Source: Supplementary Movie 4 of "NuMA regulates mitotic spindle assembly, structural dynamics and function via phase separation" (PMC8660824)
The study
The authors ask how NuMA, a large microtubule-associated protein that is in the nucleus in interphase and at the spindle poles in mitosis, behaves and contributes to the mitotic spindle in cultured human cells. They use live imaging, protein depletion, mutants and drugs.

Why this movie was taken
It follows endogenous NuMA as a cell enters mitosis with its microtubules depolymerised by nocodazole (100 ng/ml in the text); a companion movie shows an untreated cell. The cells are HCT-116 NuMA-mACF, in which endogenous NuMA carries an mAID-mClover-FLAG tag. Three panels: left, SiR-tubulin, a microtubule probe (magenta); middle, NuMA-mClover (green); right, the two merged. Spinning disk confocal imaging, one frame every 40 s, 33 frames; the printed clock (h:min:s) runs from 0 to about 21 min 20 s. Scale bar 10 µm.

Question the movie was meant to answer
How does the distribution of NuMA change during entry into mitosis when microtubules are depolymerised, and how does the tubulin signal relate to it?

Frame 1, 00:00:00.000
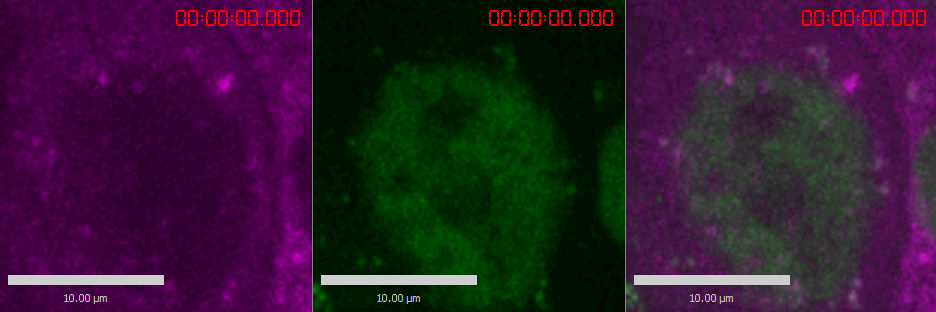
The cell is still behind an intact nuclear envelope, probably in late G2 or prophase, with NuMA and tubulin in separate compartments. NuMA-mClover fills the nucleoplasm but is sparse in two or so rounded areas, most likely nucleoli, and its mottled texture would fit exclusion from condensing chromatin, though that is a guess without a DNA marker. SiR-tubulin is excluded from the nucleus and hazy in the cytoplasm, without a clear filament array, as expected if nocodazole has left mostly unpolymerised tubulin. One bright tubulin focus sits at the nuclear edge, with a fainter one further along; these could be centrosomes retaining short microtubule stubs, but nothing here identifies them. Small dots around the nucleus appear in both channels and may be vesicles or autofluorescence rather than NuMA.

NuMA is a long coiled-coil protein that binds microtubules and dynein-dynactin. From other work, it enters the nucleus through its import signal, and importin-β blocks one of its microtubule-binding regions (PMC8047419). After the envelope breaks down, NuMA binds microtubule minus ends on its own and brings dynein there, which gathers the ends into poles (PMC5706958). Removing microtubule tracks asks where NuMA goes once released: whether it disperses, stays with chromosomes, or still gathers at particular sites, and whether tubulin gathers there too.

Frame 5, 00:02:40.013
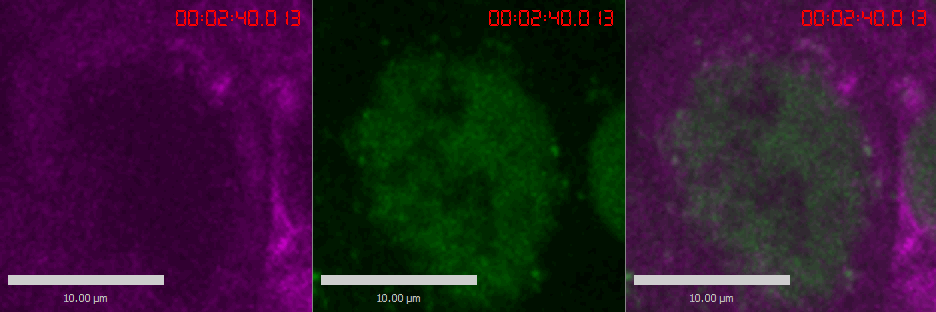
The nuclear barrier still holds in this cell, so NuMA has not yet met cytoplasmic tubulin: NuMA-mClover stays in the nucleus and SiR-tubulin stays out, at about 0.8 of its cytoplasmic level throughout. Inside, NuMA becomes a little patchier, with irregular gaps between the two rounded pale areas and a more lobed nuclear outline. That would fit prophase chromatin condensing and pushing NuMA into the spaces between, with nucleoli perhaps beginning to come apart, though the change is modest and a small focal shift could contribute.

The main tubulin focus persists at the nuclear edge, dimmer than at the start but again compact, and NuMA does not gather on it. The second focus stays sharp and about as bright as the main one until 1:20, then becomes indistinct by 2:00. Both would fit centrosomes at the nuclear surface, the second perhaps leaving the focal plane. Along the border with the neighbouring cell, tubulin now shows short streaks, probably surviving microtubules or bundles, so depolymerisation in the field may be incomplete.

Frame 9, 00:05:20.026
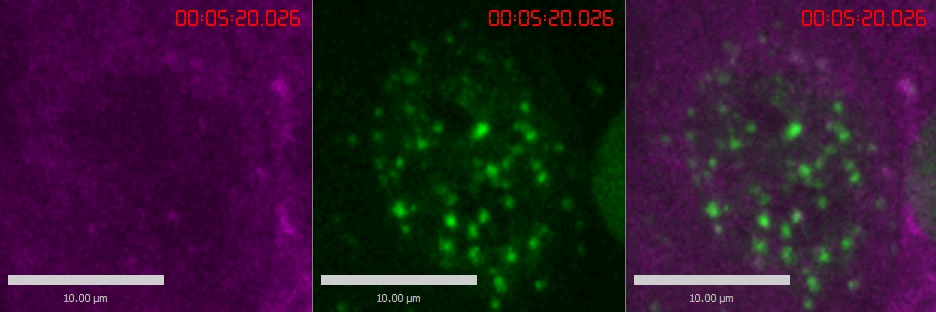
The nuclear barrier opens between 2:40 and 3:20, and NuMA begins to condense in the same interval. Tubulin inside the nuclear region rises in one step, from about 0.8 to 0.9 of the level around it, and the first NuMA foci appear at 3:20. By 5:20 dozens of compact foci fill the nuclear region while the diffuse NuMA between them fades; NuMA in the surrounding cytoplasm does not visibly rise, so the foci probably recruit existing protein. They do not gather at one or two poles. The neighbour's nucleus stays smooth, so the drug alone does not explain the change; mitotic entry probably does, perhaps through CDK1 phosphorylation and release from importins. NuMA could be self-assembling into condensates or clustering on kinetochores or tiny microtubule remnants; shape alone cannot separate these.

The region still holds less tubulin than the cytoplasm, possibly because chromatin excludes it. A few foci, including one of the first, overlap faint tubulin dots, but most do not, arguing against large microtubule arrays gathering them. The main tubulin focus is no longer compact from 3:20, leaving only a weak diffuse patch near that margin, so it has either depolymerised or gone out of focus, and its centrosome identity is unconfirmed.

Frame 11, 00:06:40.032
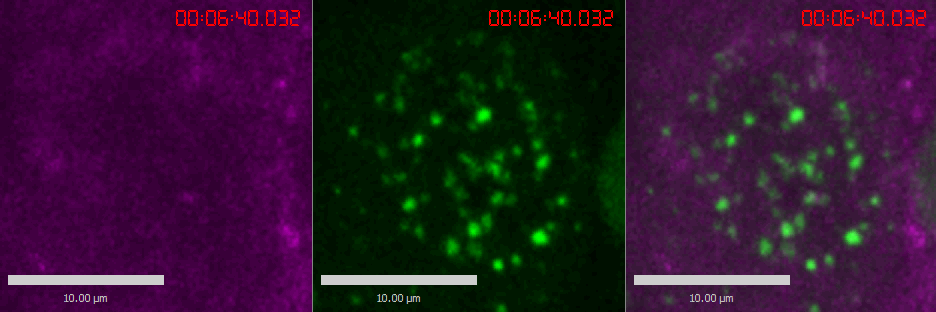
NuMA keeps consolidating into brighter, more compact foci, still with no convergence on one or two poles. Their number stays roughly constant, at about 40 to 50 in the section, so the foci grow by recruitment more than by merging: the diffuse NuMA-mClover between them fades further while several foci brighten. The large focus near the nuclear centre goes from elongated to round, and toward the lower nuclear margin a loose pair at 6:00 is replaced by one very bright focus at 6:40. Merging and rounding would suit liquid-like condensates, but at 40 s intervals, movement, refocusing or tumbling of a solid cluster could look the same. Short chains of fainter foci persist in the middle, so some NuMA may be bound to chromosomes or their kinetochores.

Tubulin exclusion from the nuclear region weakens a little more, consistent with an open envelope. One small tubulin dot, present since 3:20, persists and shifts together with a modest NuMA focus, perhaps a microtubule remnant or centrosome, but most bright foci have no matching tubulin, so NuMA clustering does not visibly require it.

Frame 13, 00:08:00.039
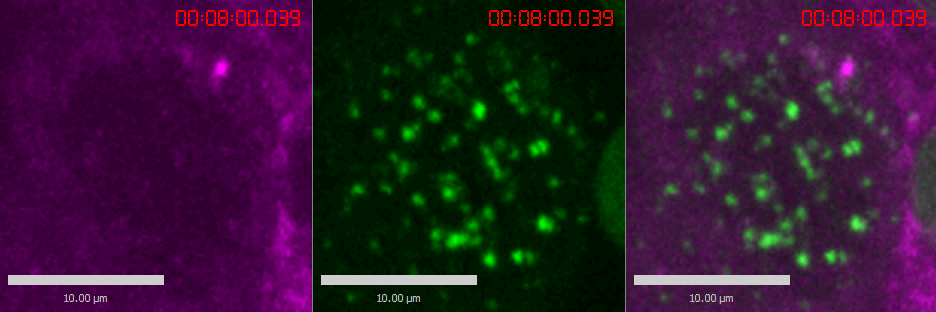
NuMA remains in dozens of separate foci and still does not gather at a pole, even though a strong tubulin focus has now appeared at the margin of the NuMA-containing region. That focus is probably a centrosome with residual microtubules. It is absent at 7:20, when only a weaker patch about 2 µm away is visible, and bright at 8:00, alongside a sharper tubulin-poor zone and a rearranged NuMA pattern, so a change of focal plane or cell movement may have brought it into view, rather than sudden nucleation. NuMA is not visibly enriched on it, as expected if little track remains to deliver NuMA to minus ends.

Some NuMA now forms doublets roughly 0.6 µm apart, a rod in the middle, and a beaded cluster toward the lower margin. Paired spots would suit sister kinetochores, and rods or chains chromosome-associated NuMA, but neither is labelled; droplets that have touched and not yet relaxed would look similar. The foci have not become fewer. The small tubulin dot that seemed to travel with NuMA is no longer distinct.

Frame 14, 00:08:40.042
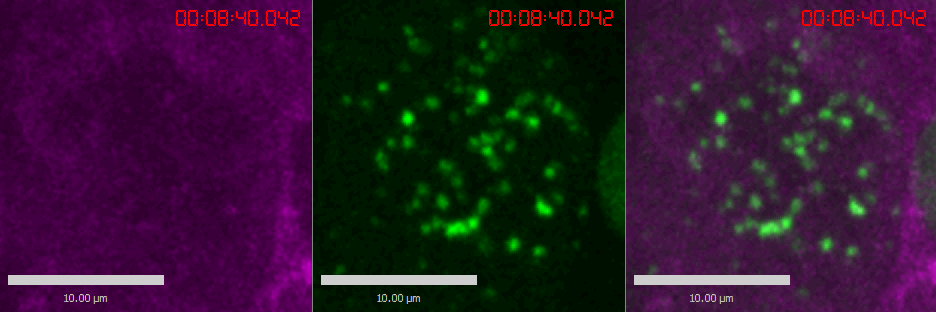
NuMA stays in many discrete foci and still does not collect at a pole, even though the tubulin focus seen at 8:00 has already gone. Its appearance and loss between single frames fit a centrosome crossing the focal plane better than microtubules growing and collapsing, and no NuMA accumulates where it was. A faint tubulin speck now overlaps the bright NuMA focus at the lower flank of the cluster field; it could be a microtubule remnant, but it is only a little above background. About a third of the foci now have such a partner, more than chance would give, while most still do not.

Several bright NuMA foci shift together by roughly 0.7–1 µm while largely keeping their spacing, which would suit attachment to a shared chromosome mass, although whole-cell or stage drift would do the same. The beaded cluster becomes a more continuous curved chain instead of rounding up, while the central rod is replaced by a knot of foci, perhaps as it tilts. NuMA held along a scaffold, possibly chromosomes, would explain the chain; so would viscous droplets that stick together and relax slowly, and its shape alone cannot decide.

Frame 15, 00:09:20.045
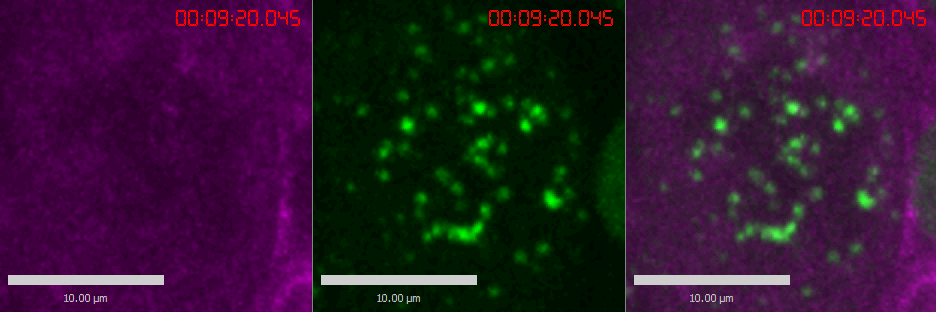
NuMA stays in separate foci with no pole forming, and those foci now move relative to one another. The upper bright focus shifts about 0.7 µm toward the centre, the lower chain moves less, about 0.5 µm, and the bright cluster on the flank nearest the neighbouring cell moves about 0.8 µm, partly in the opposite direction. Uniform drift cannot explain this alone. A turning or deforming chromosome mass, or independent jostling, probably contributes.

The curved chain keeps its outline and the flank cluster stays angular over 40 s, so NuMA does not round up quickly; a scaffold or a viscous, slowly relaxing condensate would both fit. The central knot opens into a loose arc, though tilt through the focal plane could do this.

The tubulin speck noted at the flank cluster is barely visible now. Another faint one overlaps the upper bright focus, perhaps a tiny microtubule remnant, while equally bright NuMA foci have little or none. The tubulin association is therefore still weak and limited to a minority of foci.

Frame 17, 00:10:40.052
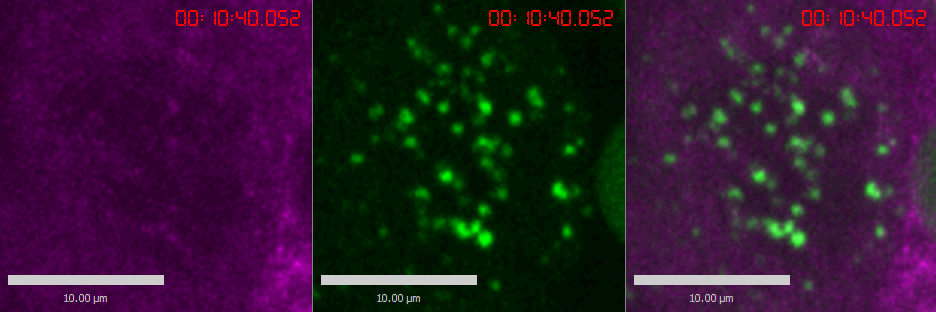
NuMA is still held in dozens of separate foci with no pole forming, but tubulin now marks more than half of them: detectable SiR-tubulin rises from about a third of the foci at 9:20 to about 60% at 10:40. Specks sit on the upper bright focus, the end of the lower chain, the focus left of centre and the flank cluster. NuMA foci of similar brightness at 6:40 mostly had none, which argues against simple bleed-through. Short microtubule remnants, new microtubules or locally concentrated tubulin would all fit.

Near the cell's upper margin toward the neighbour, two bright foci move apart, from about 1.2 to 1.6 µm by 10:00 and 1.8 µm by 10:40. The lower chain loses its smooth outline and ends as three tightly packed bright beads. The end bead may be a dim focus that lay about 1 µm away, or may have tilted into focus. The beads touch without rounding into one body, and the central arc keeps its layout, so relaxation is slow or a scaffold holds them. Left of centre, a faint elongated focus becomes compact and bright in place, through recruitment or reorientation.

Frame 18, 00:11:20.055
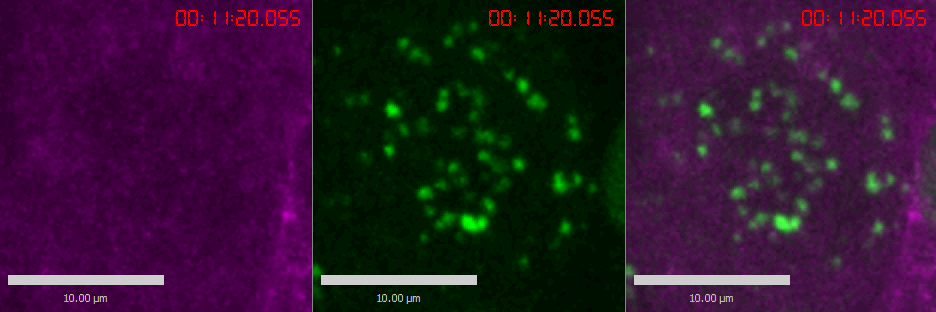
NuMA stays in dozens of separate foci with no pole forming, but the set in view changes abruptly. The bright upper focus, its tubulin speck, and the bright focus left of centre are no longer recognisable, and dimmer foci fill the middle. The flank cluster and neighbouring foci persist within about 0.5 µm, so a tumbling chromosome mass could contribute. The neighbour's nucleus also shrinks and dims, however, and tubulin at the cell border sharpens into a line, so much of this is probably a different optical section rather than NuMA dissolving and reassembling.

The three-beaded lower chain becomes a compact, two-lobed body. Its end bead may have merged or left the plane, while the flank cluster remains angular. Tubulin on the foci weakens across the whole field, including at the lower chain where NuMA stays very bright. Because the section has changed, this drop need not mean that tubulin left the clusters.

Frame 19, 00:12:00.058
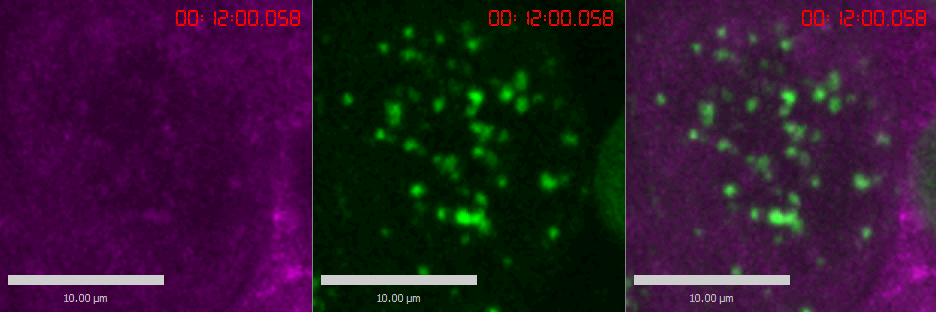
NuMA stays clustered in dozens of separate foci with no pole forming, and much of the previous change now looks optical. The neighbour's nucleus is large again and tubulin at the cell border broadens, while bright NuMA foci return to the upper middle, including a hooked doublet. The section has probably moved back towards its earlier depth, rather than NuMA dissolving and reassembling. The lower chain, flank cluster and a nearby focus all shift about 0.5–0.8 µm, mainly away from the neighbour, so drift or whole-cell movement probably contributes.

The lower chain again shows several lobes, with a short side arm, which does not support lasting fusion of its end bead and fits a tilting, flexible cluster better. Tubulin reappears with the section: a faint streak lies along the lower chain, a speck overlaps the flank cluster, and about half of the foci again carry some. The streak could be a short microtubule remnant. The bright upper doublet has almost none, so tubulin does not simply follow the amount of NuMA.

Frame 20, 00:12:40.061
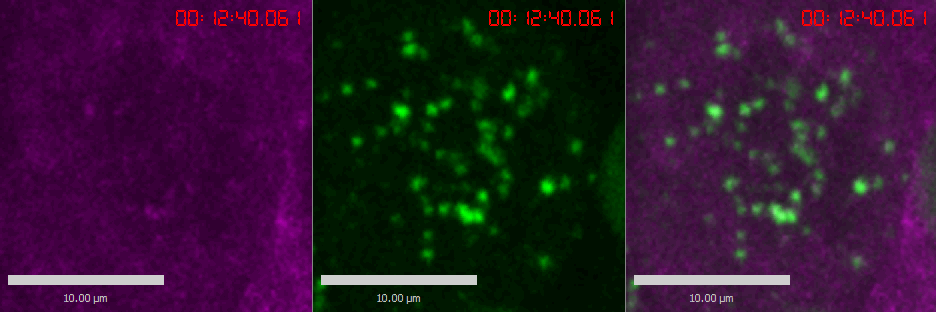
NuMA remains in dozens of separate foci with no pole forming, and its lower clusters hold their places while the upper set is exchanged. The flank cluster, lower chain and nearby foci move by less than about 0.5 µm, whereas the hooked upper doublet is lost and a focus further from the neighbour becomes bright and compact. The neighbour's nucleus appears smaller and dimmer, so tilt or a shifted focal plane probably explains much of this better than NuMA dissolving and reassembling.

The lower chain bends into a two-lobed body without rounding up, and dim foci in the middle line up as a curved string with a short rod, which would suit NuMA held along chromosomes or on short microtubules. The flank cluster now looks round, so its shape no longer argues against fluidity.

Tubulin brightens on the lower chain, and a clear speck overlaps the newly bright focus, perhaps small microtubule remnants. The flank cluster, as bright in NuMA as that focus, carries a fainter tubulin signal, so the ratio of the two differs from site to site.

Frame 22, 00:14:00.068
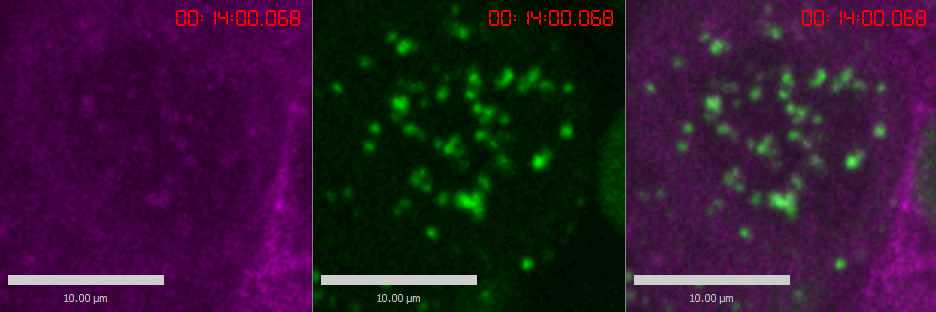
NuMA remains in dozens of separate foci with no pole forming. The flank cluster and a focus above it rise together by about 1.2 µm in the last 40 s, while the lower chain and the upper foci move about half as far. That suggests part of a shared mass turning or deforming, probably the chromosomes. The section depth may have shifted too, since more of the neighbour's nucleus appears and the border tubulin sharpens.

The lower chain goes from bar-like to a three-armed body. The flank cluster, round earlier, gains a lobe where small satellites had been, and left of centre faint spots give way to an irregular, brighter clump. Contacts that stay branched mean that NuMA bodies stick to each other or to a scaffold without rounding up quickly.

Faint tubulin stays with the lower chain and upper-left focus, and weaker tubulin lies at the flank cluster, as it does at more than half of the foci. NuMA could be retaining microtubule remnants, promoting new ones or concentrating free tubulin.

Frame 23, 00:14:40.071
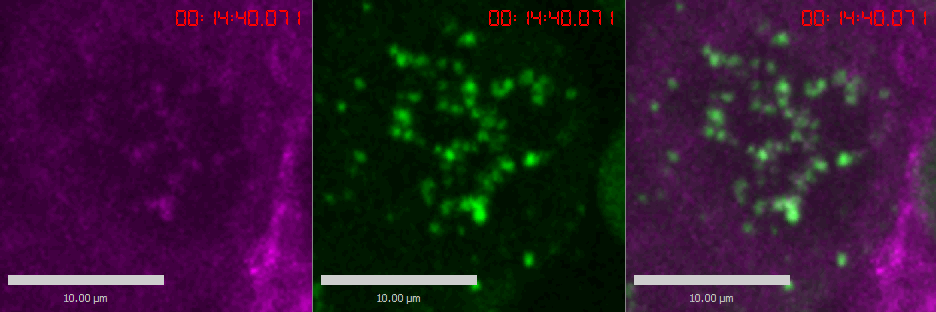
NuMA stays in dozens of separate foci with no pole forming, and the tubulin on them becomes brighter. SiR-tubulin above the lower chain brightens into a small forked patch that roughly follows NuMA's branched outline. Faint specks also overlap the newly compact central focus, a focus in the upper middle and part of the string above the chain. NuMA may be retaining microtubule remnants or concentrating free tubulin, or both may sit on kinetochores; overlap alone does not show which recruits the other. The flank cluster is among the brightest yet has only weak tubulin, so simple bleed-through remains a poor explanation.

The flank cluster shifts about 0.5 µm away from the neighbour, and foci now line up between it and the lower chain. The bright upper-left body gives way to three or so smaller foci. This could be a true split, as NuMA bodies in a companion nocodazole movie do divide over one or two frames, or a turning cluster or change of depth showing parts that were stacked before. Strings of foci would suit NuMA on a shared scaffold, probably chromosomes or short microtubules.

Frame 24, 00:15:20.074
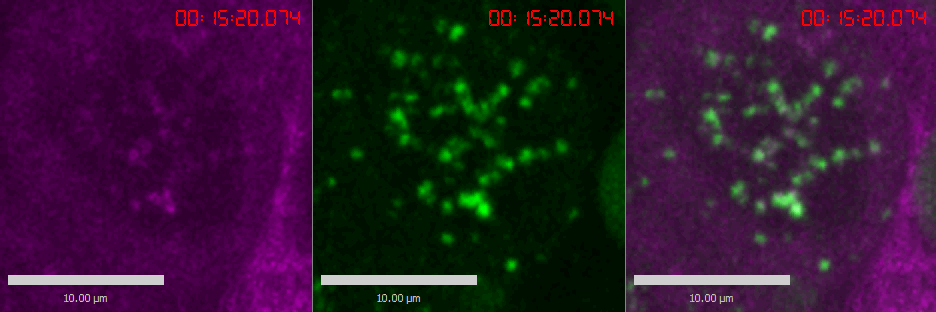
NuMA stays in dozens of separate foci with no pole forming, while faint tubulin becomes more distinct at the lower clusters. SiR-tubulin over the lower chain resolves into two or so small patches that follow its NuMA lobes, a separate speck lies beside them over a smaller NuMA focus, and the patch at the central focus widens. Recurrence at the same clusters suggests a real association, from either microtubule remnants or concentrated tubulin. The brightest upper foci have little match, so NuMA amount alone does not set it.

In the upper middle, spots that were separate now lie along two arms meeting in a V, with fainter NuMA between them, and the string from the lower chain toward the neighbour gains an outer focus as the bright flank cluster dims almost in place. This would suit a flexible scaffold, perhaps chromosomes, tilting or deforming. Border tubulin also blurs, so a change of depth may account for some of this, and the dimming need not mean NuMA left the flank cluster.

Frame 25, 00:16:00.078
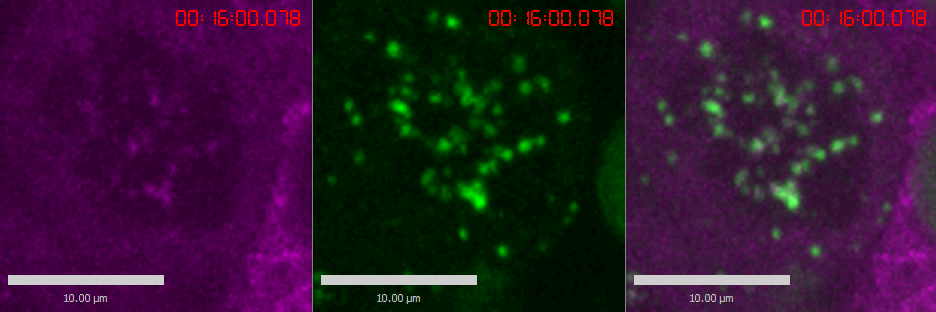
NuMA stays in dozens of separate foci with no pole forming, and tubulin now travels with several of them. The lower chain, the string beside it, the central focus and the upper-left cluster all shift about 0.6 µm nearly the same way with their spacing mostly kept. SiR-tubulin specks at the lower chain and central focus shift by a similar amount, which makes chance overlap unlikely. Specks also match foci in the string, and the bright upper-left cluster carries some tubulin, though less than the central focus does. About 70% of the foci are now marked. Short microtubule remnants or tubulin concentrated by NuMA would both fit.

The shared shift suits drift or a moving scaffold, but some outlying foci depart from it: a close pair on the side away from the neighbour moves inward and spreads apart. These may be NuMA bodies free of the central mass.

In the lower chain, the bead and bar join into a broader, triangular body, through partial fusion or tilt. One V arm fades while border tubulin breaks up, so a depth change remains likely.

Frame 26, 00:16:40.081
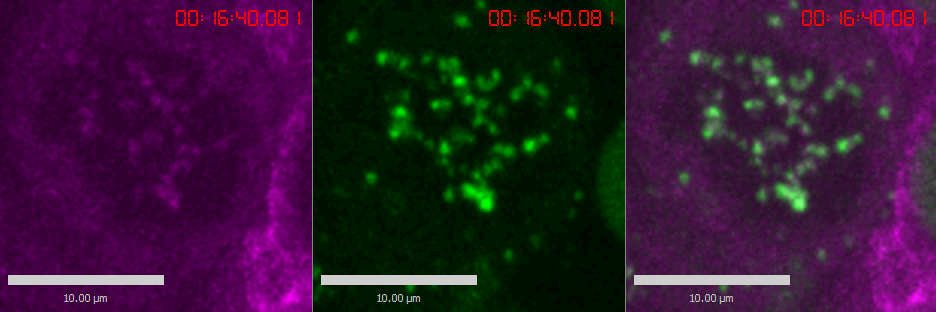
NuMA stays in dozens of separate foci with no pole forming, and tubulin now follows it across much of the cluster field, marking about three quarters of the foci. SiR-tubulin forms a faint beaded line along the diagonal NuMA string in the upper middle, another between the central region and the lower chain, and spots at the upper-left cluster. The match in layout strengthens a real association. The lower chain carries the strongest tubulin, but the flank cluster, just as bright in NuMA at its peak, has much less, so the two do not scale simply. Short microtubules or tubulin concentrated by NuMA still both fit.

NuMA also looks more linear: fainter foci bridge the lower chain to its neighbouring string, and a curved arc appears in the upper middle. This suits NuMA along a shared scaffold, perhaps chromosomes, kinetochores or the short microtubules themselves. The lower chain's triangular body returns to a slanted bar, favouring tilt over fusion. Border tubulin sharpens and the outlying close pair is lost, so a depth change probably contributes to these rearrangements.

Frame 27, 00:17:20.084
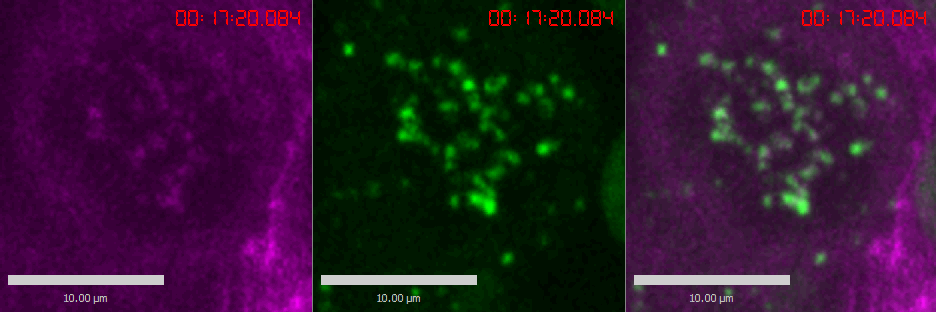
NuMA stays in dozens of separate foci with no pole forming, and their arrangement is now clearly conserved. The diagonal string, curved arc, paired upper-left cluster and lower chain are all recognisable, each shifted toward the neighbour by roughly 0.4 µm at the lower chain to 0.9 µm at the flank nearest that cell. Drift may supply part of this, but the uneven shift also suggests a flexible scaffold, probably chromosomes, stretching or turning. Outlying foci do not follow it: one above the field moves about 0.8 µm inward, while one beyond the lower chain moves only about 0.2 µm, so they may be NuMA bodies free of the main mass.

SiR-tubulin keeps its position relative to NuMA: it follows the diagonal string as a more continuous faint curve and brightens at the upper-left cluster, strengthening their association. Short microtubules or locally concentrated tubulin could both produce this.

At the lower chain, the neighbouring beads now look like short rods, one joining it as an arm, through bridging or tilt. It remains branched rather than rounding up.

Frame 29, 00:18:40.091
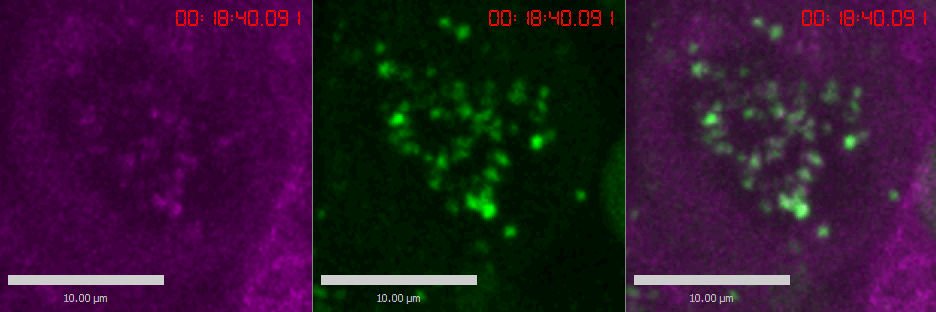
NuMA stays in dozens of separate foci with no pole forming, but one apparently free body approaches the main field. The outlying focus beyond the lower chain closes from roughly 3.5 to 2 µm, mostly in the last 40 s, without clear tubulin. Diffusion, crowding or cell flow could bring it closer; another outlier, toward the neighbour, moves much less, so this is not general convergence.

Within the field, the lower chain is nearly stationary while the upper foci near the neighbour are rearranged; some may shift inward by 1 µm or more, as in a turning or deforming mass, but they change too much between frames to be followed with confidence. The chain separates into beads at 18:00, then looks joined but still branched, so tilt or focus remains likelier than completed fusion.

Tubulin at the flank cluster strengthens and moves with it, and the lower chain keeps clear lobed tubulin. Along the diagonal string NuMA and tubulin fade together, probably a depth change or tilt. Microtubule remnants and concentrated tubulin both still fit.

